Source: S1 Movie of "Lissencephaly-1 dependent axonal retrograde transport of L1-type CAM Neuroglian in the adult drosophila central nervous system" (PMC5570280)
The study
The authors use the Giant Fiber, a very wide axon running from the brain to the ventral nerve cord, to film axonal trafficking of tagged Nrg in adults, and test how regulators of the motor protein dynein affect it.

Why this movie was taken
It is part of the basic description in an otherwise wild-type background, with mCherry-tagged Nrg; a companion movie uses an eGFP tag. Nrg carrying mCherry at its cytosolic C-terminus is expressed in the Giant Fiber (UAS-Nrg-mCherry; R68A06-Gal4). The dissected nervous system was imaged by confocal microscopy at the cervical connective. Single greyscale panel; brightness reports Nrg-mCherry. Tagged Nrg is also strong on the axonal plasma membrane, so a small stretch of axon was photobleached for 25 s before filming to make vesicles easier to see. The soma is to the left, the synaptic terminal to the right. 4 frames per second; first minute after bleaching. Scale bar 1 µm.

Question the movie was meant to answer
Do Nrg-mCherry vesicles move in the adult axon and, if so, in which direction or directions, how fast and how steadily?

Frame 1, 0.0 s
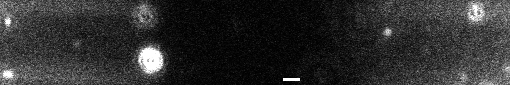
The Giant Fiber axon is a long-distance supply line. Neuroglian, a transmembrane adhesion protein, is made in the soma, carried out in vesicles and inserted into the axonal membrane, from which it can be endocytosed and recycled, returned or degraded. Axonal microtubules generally point plus-end outward, so kinesins should drive cargo toward the terminal and dynein toward the soma. The cytosolic mCherry tag reports Nrg in both membrane and vesicles, and the experiment asks which way the vesicles go, how fast and how steadily.

Just after bleaching, roughly 10 µm of axon has lost its Nrg-mCherry signal, though the protein itself should still be there. The flanking axon keeps a diffuse haze, stronger along its sides on the soma side, as expected for surface Nrg. Any bright vesicle that now appears in the dark gap has probably come in from a flank.

Candidate cargo waits on both sides: submicron puncta, and larger bodies of about 1.5 µm at the soma-side border, one very bright and one dimmer and ring-like. The large ones could be late endosomes or lysosomes, where acid-tolerant mCherry can persist, but rings and saturation also arise when a small bright vesicle lies out of focus, so their true size is unknown. One frame cannot show which are moving.

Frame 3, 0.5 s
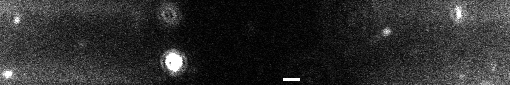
The Giant Fiber is carrying Nrg in both directions at once. The two large vesicles at the soma-side border move into the bleached stretch, toward the terminal, each covering about 1.4 µm in half a second (2.5 to 3 µm/s) with little change of pace. A punctum behind them goes the same way at about 1 µm/s. On the terminal side a vesicle runs about 1 µm toward the soma, fast at first and then slower. Two other puncta stay almost still, so drift of the axon cannot explain the movement.

Such straight, fast runs suit motors on microtubules, probably a kinesin outward (in other neurons kinesin-3 reaches these speeds) and dynein inward, though the frames identify neither.

The soma-bound vesicle shrinks from a ring to a compact spot as it moves, so the rings and large sizes are probably defocus, and they give little support for late endosomes or lysosomes.

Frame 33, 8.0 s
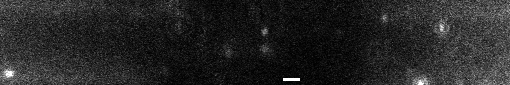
Individual Nrg vesicles now show their transport style: steady outward runs, and more uneven travel toward the soma. The two large vesicles cross the whole bleached stretch, about 15 to 16 µm in 7.5 s (about 2 µm/s). They slow at times, but neither visibly reverses. Smaller puncta follow from the soma side at up to about 3 µm/s; one later slows to about 1 µm/s.

The first soma-bound vesicle decelerates and is parked by about 5.5 s. A formerly still punctum starts moving somaward at 1 to 1.5 µm/s, so it was paused, whereas the one far on the soma side stays put. Motor detachment, regulation or microtubule obstacles could explain such pauses. Outward and inward vesicles pass without turning, probably on separate tracks.

The brightest vesicle swells into a broad ring, then becomes compact again, supporting defocus as it changes depth. The diffuse signal stays low between vesicles, so surface Nrg has barely refilled the gap.

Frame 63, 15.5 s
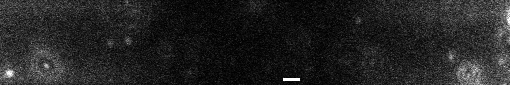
The Giant Fiber keeps its two-way traffic going, and one Nrg vesicle now works in both directions. It enters from the terminal side near 9.3 s, runs about 3.6 µm toward the soma at roughly 2 µm/s, waits for about 0.75 s, then turns and leaves outward by 12.8 s at up to 3 µm/s. Kinesin and dynein were probably both on board, although an obstacle could have triggered the switch.

Outward cargo is steady only in part. One out-of-focus vesicle covers about 16 µm toward the terminal at 2.5 µm/s or so with no visible pause, but a faint one near the axon's side goes outward at only about 0.8 µm/s and almost stops by 14 s. In the bleached stretch, a soma-bound punctum stands still from about 9 to 11.8 s, then resumes in the same direction at about 2 µm/s. A neighbour pauses for about 2 s and restarts earlier. Staggered restarts suggest that each vesicle's motors, or local obstacles on its track, set the pauses, rather than an axon-wide stall.

A punctum parked near the terminal-side border moves somaward about 2 µm, then slips back about 0.5 µm, perhaps through opposing motors or loose tethering. The punctum far on the soma side remains still.

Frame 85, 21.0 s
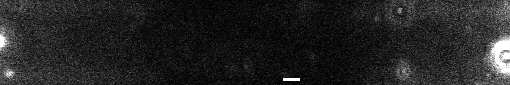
The Giant Fiber shows again that one Nrg vesicle can work in both directions. The vesicle that had entered from the soma advances another 1.3 µm or so, turns round by about 17 s, and runs back at up to 2.3 µm/s, leaving on the soma side. Both motors were probably on board, with dynein winning over kinesin, although an obstacle could have triggered the switch. Since outward cargo turns as well as inward cargo, reversal is not a property of one direction.

Soma-bound vesicles mix long runs with halts. A small punctum covers about 8 µm into the bleached stretch at 1 to 2 µm/s without a visible stop. A bright vesicle runs about 6 µm at roughly 1.3 µm/s but stands still from about 20.3 s. A third averages about 0.7 µm/s, its pace more variable, and is also at rest from about 20.5 s. The two previously paused puncta draw together and continue somaward.

The punctum near the terminal-side border shuttles back and forth within about 1 µm, fitting opposing motors or a loose tether. Bright cargo has appeared at both edges, its direction still to be confirmed.

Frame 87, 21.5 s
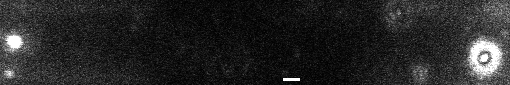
The Giant Fiber turns another Nrg vesicle round: the soma-bound one that had just halted near the terminal-side border now moves about 1 µm outward, fast and then slower. This time outward drive, probably kinesin, takes over from dynein within about half a second of rest, the opposite switch from the one near the soma at 17 s.

Both bright arrivals are moving into the imaged stretch from opposite ends. The very bright vesicle from the terminal side runs about 1.3 µm toward the soma at an even 2.6 µm/s, matching the fastest outward cargo. Dynein, the likely motor, can therefore be as quick and steady as the outward motor over a short run. Its concentric bright and dark rings fit a saturated, out-of-focus vesicle, so its true size remains unknown. The vesicle from the soma side advances outward at about 1.8 µm/s, passing a punctum that stays still.

The shuttling punctum near the terminal-side border heads outward at about 1.9 µm/s, closing on a nearly stationary vesicle. A faint punctum in the bleached stretch heads somaward at about 1.8 µm/s. Movement and rest side by side again point to control at each vesicle or its track.

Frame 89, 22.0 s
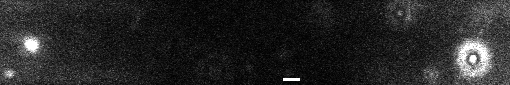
The Giant Fiber's two brightest Nrg vesicles keep their opposite headings but change pace. The soma-bound one slows to about 1.3 µm/s, half its earlier speed, while the outward one covers about 1 µm at 2 µm/s, nearer 2.4 and then 1.7. The somaward "even" run was therefore only a short stretch. Fewer engaged motors, opposing kinesin or local crowding could slow it. Its rings travel with it, fitting defocus.

Near the terminal-side border, the vesicle that has just turned round barely advances at first, then jumps about 0.6 µm outward, over 2 µm/s, so its new outward drive hesitates but holds. The small punctum closing on the nearly stationary vesicle seems to pass it and emerge on the terminal side at about 1.9 µm/s; if so, they probably use different tracks and neither docked nor fused.

In the bleached stretch, the faint punctum holds about 1.7 µm/s toward the soma. The punctum at the soma-side edge remains parked, again ruling out axon drift.

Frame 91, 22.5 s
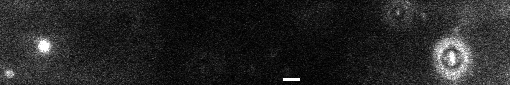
The Giant Fiber's soma-bound Nrg vesicle regains its pace, so the slowing noted at 22.0 s was brief and needed no lasting loss of motors. It covers about 1.2 µm at 2.4 to 2.6 µm/s, while the bright outward vesicle slows to about 1.4 µm/s. Either direction can therefore be the faster at a given moment, as expected if load, engaged motors or local crowding vary for each vesicle. The soma-bound vesicle's dimming halo and stretched core probably reflect changing focus rather than a change in shape.

Near the terminal-side border, the small punctum is now clear of the nearly stationary vesicle and still heading outward at about 1.8 µm/s, strengthening the case that it passed without docking. The hesitant outward vesicle heads toward the bright soma-bound one and is lost in its halo, so whether they meet or pass is unknown.

The faint punctum in the bleached stretch continues somaward at about 1.4 µm/s, and the one at the soma-side edge stays parked.

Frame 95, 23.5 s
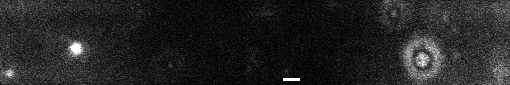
The Giant Fiber's two brightest Nrg vesicles trade pace again. The soma-bound one runs at about 2 µm/s and then eases to 1.4 µm/s, while the outward one holds 1.4 to 1.7 µm/s and then jumps to about 2.8 µm/s. They are still far apart, so neither change comes from their meeting, and motor number or local track conditions remain likely causes.

A blurred vesicle emerges terminal-side of the bright soma-bound one and moves outward at a steady 2.4 µm/s. It is probably the hesitant vesicle lost at 22.5 s, which would mean the two passed without docking, though the halo hid the crossing. A faint punctum trails the bright vesicle somaward at only about 1 µm/s.

At least three dim puncta move somaward in the bleached stretch, two at roughly 1.6 to 2 µm/s and one nearly stopping at the end. The small outward punctum averages about 1.3 µm/s, while the one at the soma-side edge stays parked.

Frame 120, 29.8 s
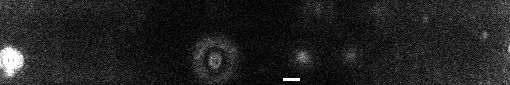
The Giant Fiber's two brightest Nrg vesicles finally meet and pass without stopping, between 27.8 and 28.8 s. The outward one covers about 13 µm at 1.8 to 2.5 µm/s, the soma-bound one about 12 µm at 1.6 to 2.2 µm/s. Both are slightly slower afterwards, but within their earlier variation. One is sharp while the other stays a defocused ring, so they lie at different depths and probably use different microtubules. In such a wide axon, opposing cargo need not collide.

Over these longer runs, both directions are similarly fast and sustained, further weakening the early contrast between steady outward and halting inward traffic. Other soma-bound cargo differs: one ringed vesicle hesitates, then averages about 0.7 µm/s, while another accelerates from about 0.6 to 1.8 µm/s.

A saturated vesicle appears at the soma-side edge by 29.8 s, probably arriving outward at 1.4 µm/s or more, beside the still-parked punctum. The diffuse signal remains low in the bleached stretch, so this traffic has not visibly refilled surface Nrg.

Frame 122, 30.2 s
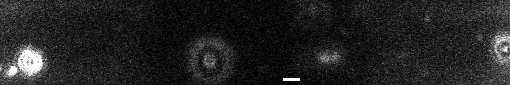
The Giant Fiber keeps loading both ends of this stretch, and new Nrg cargo now follows in close succession. The saturated vesicle at the soma-side edge is confirmed as outward, moving about 1.1 µm at roughly 1.8 and then 2.8 µm/s. A smaller bright vesicle, previously out of view, probably enters about 1 µm behind it and moves at about 2.5 µm/s. The similar pace could mean neighbouring tracks or chance; the parked punctum lies so close that its own restart is a weaker alternative. At the opposite edge a ringed vesicle arrives soma-bound at roughly 1.4 to 2 µm/s.

Between them, an outward vesicle at 2.4 to 3 µm/s closes on a soma-bound one that slows from about 2.6 to 1 µm/s. Their signals now overlap, so passing, contact or fusion cannot yet be told apart. The large ringed vesicle still creeps somaward at 0.5 to 0.8 µm/s while a punctum near the terminal side stays put, so pace remains set vesicle by vesicle.

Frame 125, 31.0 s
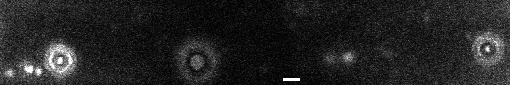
The Giant Fiber resolves the encounter left open at 30.2 s: the two opposing Nrg vesicles merge into one spot and separate again within about 0.5 s, so they did not fuse lastingly. They most simply passed, one continuing outward at 1.5 to 2.1 µm/s and the other creeping somaward, then nearly stopping. Brief contact could have slowed the second, but it was slowing beforehand, and a bounce cannot be strictly excluded.

On the soma side, outward cargo now comes as a train of three. The saturated leader keeps 2 to 2.8 µm/s, its follower drops from about 3 to 1.4 µm/s and lags, and a newly entered third gains on it at about 2.6 µm/s. Their paces diverge, so they are probably hauled separately. A punctum remains at the parked site, making it unlikely that the follower was that punctum restarting.

Soma-bound traffic continues, the large ringed vesicle quickening to about 1 µm/s and the recent terminal-side arrival averaging 1.4 µm/s.

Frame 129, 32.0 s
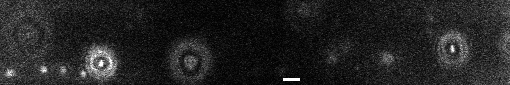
The Giant Fiber's outward train proves to be at least four vesicles, each keeping its own pace. The saturated leader runs at about 2.4 µm/s, and the small vesicle just behind it gains slightly at 2.3 to 3 µm/s. Behind them, one bright spot resolves into two from 31.5 s, the front at about 2 µm/s and the rear at about 0.9. The two were probably separate vesicles, unresolved as one overtook the other, although fission of a single carrier is possible. The parked punctum does not move.

In the bleached stretch, a faint soma-bound vesicle at about 2.4 µm/s and an outward one at 2.3 µm/s merge near 31.5 s and emerge on opposite sides, most simply another pass at full speed. The vesicle from the earlier encounter is now halted, and the large ringed one slows to about 0.4 µm/s. The terminal-side arrival quickens to about 2.1 µm/s, so slowing is not shared by all soma-bound cargo.

A defocused vesicle enters from the soma at about 3 µm/s; another appears at the terminal-side edge, its direction unconfirmed.

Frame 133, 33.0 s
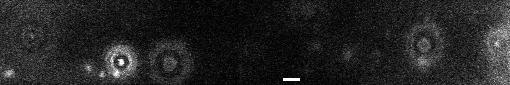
The Giant Fiber's outward Nrg train bunches up because its leader almost stops. The saturated vesicle falls from 2.6 to below 0.5 µm/s, while the vesicle behind closes to about 0.3 µm along the axon and slows from 2.7 to 1.1. A shared local obstacle or crowding is possible, but the two lie about 0.7 µm apart across the axon, so coincidence is too. The rear two keep about 2.3 and 2.6 µm/s, the last having recovered from its brief slowing. The defocused vesicle that entered fast also halts, and the parked punctum stays put.

Soma-bound cargo advances meanwhile: the large ringed vesicle quickens to 1.1–1.6 µm/s and the terminal-edge arrival proves soma-bound at about 1.4. Another, at 1.2–1.9 µm/s, draws level with an outward one (about 2.1 µm/s) roughly 1 µm to its side, supporting separate tracks.

In the bleached stretch, the formerly soma-bound vesicle that had halted probably reverses, moving about 0.8 µm outward before stalling, as a faint soma-bound punctum crosses it. Switched motor dominance could explain this, though their overlap leaves identity uncertain.

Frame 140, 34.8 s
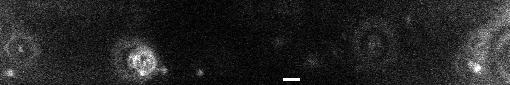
The Giant Fiber's stalled saturated Nrg vesicle restarts outward after about 1.2 s of near rest, at 2.3–2.7 µm/s from 34.2 s. Meanwhile its follower overtakes it at about 2.8 µm/s, and another train vesicle passes too. This weakens the idea of an obstacle shared by the train; the follower's slowing was only brief. The large ringed soma-bound vesicle, at about 1.4 µm/s, comes alongside just as the stalled one restarts and seems to continue past it. That timing could be coincidence, or local disturbance could have freed the stalled vesicle.

The defocused vesicle that had halted near the soma turns back and leaves the field, probably with dynein taking over. A brighter one then enters outward at about 2 µm/s, so the same vesicle returning is possible but less likely.

In the bleached stretch, the vesicle that had probably reversed and stalled runs somaward again at 2–3 µm/s, while a faint soma-bound neighbour nearly stops. A ringed vesicle farther terminal-side also falls from about 2 to 0.2 µm/s, as new soma-bound cargo behind it quickens to 2.

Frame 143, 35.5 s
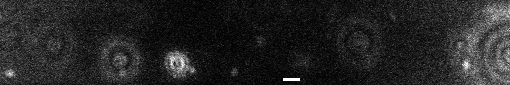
The Giant Fiber resolves the soma-side encounter: the saturated outward Nrg vesicle and the large ringed soma-bound one are now clearly apart, so they neither fused nor turned. Over 0.75 s the restarted vesicle covers about 1.9 µm at 2.2–3 µm/s, back at its earlier pace, so its stall left no lasting loss of drive. The ringed vesicle continues at about 1.1 µm/s. A small soma-bound punctum gains on it at up to 1.8 µm/s, probably on its own track.

The two smaller train vesicles keep 2–3 µm/s ahead, and the recent soma-side entrant follows at about 2.6 µm/s, fading as it probably leaves focus.

In and beyond the bleached stretch, soma-bound pauses prove brief again: a faint punctum quickens from about 0.8 to 1.7 µm/s, and the ringed vesicle that had slowed to 0.2 resumes at 1–1.4. Dynein probably stayed engaged or rebound quickly. A very bright defocused vesicle now edges in from the terminal side, probably soma-bound, while the soma-side punctum stays parked.

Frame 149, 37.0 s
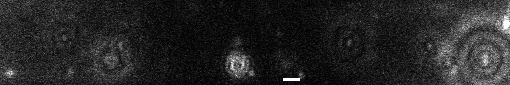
The Giant Fiber now shows outward Nrg cargo running smoothly while much of the soma-bound cargo falters. The saturated vesicle covers about 3.6 µm at 2.4 µm/s without another stall. A small vesicle keeps roughly 0.5 to 0.9 µm ahead, from matched speed or loose linkage, while the other train member pulls away at 2.6. Two soma-side entrants follow at about 2.5 µm/s, one passing the large ringed vesicle.

That ringed vesicle slows from about 0.7 to 0.2 µm/s as a small soma-bound punctum overtakes it at 2 µm/s, so a general loss of dynein drive is unlikely. Farther along, a faint punctum and another ringed vesicle nearly stop, then restart somaward at about 1.3 to 1.7 µm/s. The very bright terminal-side arrival proves soma-bound, slowing similarly before quickening. The pauses overlap, perhaps by chance, but the parked punctum and steady outward traffic exclude axon drift.

Another saturated vesicle appears at the terminal-side edge, probably soma-bound.

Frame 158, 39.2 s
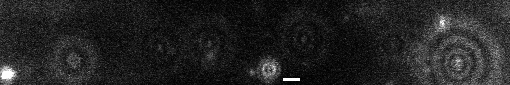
The Giant Fiber's saturated outward Nrg vesicle reverses. It keeps 2.2 to 3 µm/s until 38.0 s, nearly halts by 38.5 s, then backs somaward at about 1 µm/s and slower. Its small companion, probably the one formerly just ahead, now lies about 1 µm behind and stops and reverses with it at nearly constant spacing. That favours loose linkage or a shared track problem, with dynein probably taking over, though chance remains possible. Other outward cargo holds about 2.3 to 2.5 µm/s, so outward drive has not failed generally; smooth outward running at 37.0 s did not last.

A diffuse soma-bound vesicle crosses the saturated one just before its stall, continuing at 1.5 to 2 µm/s, so contact could have contributed. The large ringed vesicle restarts at about 1.8 µm/s, then stalls again from 38.5 s. The terminal-edge arrival is confirmed soma-bound, easing from 2 to about 1.1–1.7 µm/s. A saturated vesicle appears at the soma-side edge, probably outward, its glare hiding the parked punctum.

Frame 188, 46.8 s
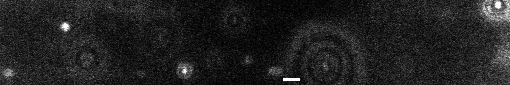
The Giant Fiber turns two more Nrg vesicles outward. The reversed bright vesicle backs somaward about 1.7 µm, rests from roughly 40.5 to 42.5 s, resumes at about 1.5 µm/s for some 4 µm, then turns near 45.6 s and moves about 1.2 µm outward. The diffuse soma-bound vesicle that had crossed it also turns, at 40.5 s, and goes outward at about 1.3 µm/s until it stops near 43.5 s. Both motors probably stay on board, with neither dominating for long.

The small companion barely moves while the bright vesicle runs somaward, then goes outward about 1.7 µm from 45 s, so the loose linkage I favoured at 39.2 s now looks unlikely.

The saturated soma-side arrival is confirmed outward at about 1.8 to 2.5 µm/s, passing the parked punctum and, near 44.2 s, the reversing vesicle. The switch back follows that pass, but contact cannot be shown. Another bright vesicle enters outward at 45.3 s at about 2.6 µm/s, and a very bright defocused one edges in from the terminal side from about 44 s.

Soma-bound cargo remains mixed: one vesicle covers about 12 µm without a visible stop, while the large concentric-ringed one varies between about 0.5 and 1.5 µm/s. The large ringed vesicle reaches the soma-side edge, and a similar one then heads outward at about 2.8 µm/s, either a reversal or new cargo.

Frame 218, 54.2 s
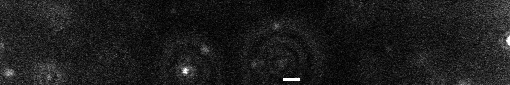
The Giant Fiber's Nrg cargo turns repeatedly in this interval. The bright vesicle that has already turned twice runs outward about 4.6 µm, slowing from about 1.5 µm/s to rest. It turns near 50.2 s and goes back to about its starting place at up to 2 µm/s. The bright entrant near the soma side turns near 48.2 s and leaves somaward by 52.3 s. At the other end, the very bright defocused vesicle that had edged in somaward turns near 48.5 s and backs out of view by about 50 s. A small punctum, probably the one that turned at 40.5 s, rests, runs somaward at about 2 µm/s, waits about 1.5 s, then heads outward from about 52.8 s. Turning in both directions fits kinesin and dynein both staying on board, although local obstacles could trigger switches.

The large concentric-ringed vesicle stalls for about 5 s, then restarts somaward at roughly 1 µm/s. Another soma-bound vesicle passes it, covering about 12.5 µm at 2 µm/s, so its stall reflects its own motors or track. The punctum at the soma-side edge stays parked. A saturated vesicle reaches the terminal-side edge at 54.2 s, direction unconfirmed.

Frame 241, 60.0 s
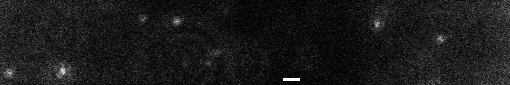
The Giant Fiber ends the first minute with two-way Nrg traffic undiminished, and the saturated terminal-side arrival proves soma-bound. It stands still for about 0.75 s from 55.8 s, then restarts and quickens to nearly 2 µm/s. A second vesicle closes to about 0.7 µm behind it at nearly 2 µm/s, then almost stops as the leader pulls away, so they are probably hauled separately.

A new outward vesicle covers about 9.5 µm at a steady 2.2 to 2.6 µm/s. Between 59 and 60 s it passes a soma-bound punctum on almost the same line, with both near 2.3 µm/s; their unequal brightness argues against a bounce. That punctum had slowed to about 0.3 beforehand. Another bright soma-bound vesicle advances 7 µm without a visible stop, quickening from 1.1 to 1.6.

Outward runs again look steadier, but the earlier outward stalls and reversals make this a tendency, not a rule. The soma-side punctum remains parked, and the bleached stretch stays dark between vesicles. Its haze holds roughly level while the flanks and the parked punctum lose nearly half their signal or more over the minute, probably to imaging. A small refill of surface Nrg could therefore be masked, but no large one occurs.

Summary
The Giant Fiber moves Neuroglian, made in the soma, along its axon in vesicles, and this adult axon runs that traffic both ways at once. By 0.5 s vesicles enter the bleached stretch from both flanks, and by 8 s two large ones have crossed it outward. Soma-bound cargo often pauses and restarts (8–15.5 s), yet also makes long runs without a visible stop (15.5–21 s and later). Vesicles of both headings turn round, first near 11.3 s and then many times. The two brightest vesicles pass in opposite directions near 28 s, and closely spaced outward vesicles, each with its own pace, enter from 30 s. One outward vesicle stalls at 33 s, restarts by 34.2 s, reverses near 38.5 s and turns again near 45.6 and 50.2 s. Traffic continues at 60 s. Kinesin outward and dynein inward are the likely motors, probably often on the same vesicle, but the frames identify neither. The bleached stretch stays dark between vesicles; because the rest of the axon fades during imaging, a small refill of surface Nrg could be hidden, but a large one within a minute is excluded.

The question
The movie clearly shows that Nrg-mCherry vesicles move in the adult axon, both toward the terminal and toward the soma (0.5, 8, 21.5 and 27.8–28.8 s). Moving outward vesicles mostly travel at 1.5–3 µm/s, often steadily (8, 15.5, 60 s). Moving soma-bound ones range from about 0.5 to 2.6 µm/s, with more pauses and changes of pace (15.5, 37 s). Steadiness is a tendency, not a rule: some soma-bound vesicles run 12 µm without a visible stop (46.8, 54.2 s), while outward ones can stall or reverse (15.5, 21, 33, 39.2 s). This matches later work on the same axon, which describes fast, continually moving Nrg vesicles in both directions plus slow soma-bound ones that often change speed (PMC6640005). Speeds here come from one axon, and defocus and crossings blur identities, so directional averages and proportions need several animals.

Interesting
1. Individual vesicles reverse, in both senses: outward to somaward (17, 38.5, 48.2, 50.2 s) and somaward to outward (11.3, 21, 40.5, 45.6, 52.8 s). Purified dynein and kinesin-3 bound to the same artificial vesicle produce runs, pauses and reversals without any regulator (PMC10662051), so chance shifts between opposing motors could suffice here; adaptors or track obstacles remain alternatives. The turns at 11.3 and 48.2 s are the most certain; turns of vesicles that cross others depend more on identity. Two-colour imaging of Nrg with tagged kinesin or dynein, plus acute motor inhibition, would test this.

2. One punctum at the soma-side edge stays parked nearly throughout, although glare hides it at times. It could be a tethered vesicle, a membrane cluster or a stationary endosome. Its immobility is well supported; its identity is unknown. Surface-selective labelling of extracellular Nrg, endosomal markers and longer filming could separate these.

3. Large, bright vesicles travel both ways alongside small, dim puncta, suggesting distinct carriers. Confidence is low: defocus and saturation distort size, and acid-tolerant mCherry may persist in degradative compartments. In this axon, LAMP1-marked endo-lysosomes also move both ways, and APPL accompanies Nrg only in slow soma-bound vesicles (PMC6640005), so several carriers are plausible. Rab and lysosomal markers, an acid-sensitive tag and volumetric imaging would help identify them.

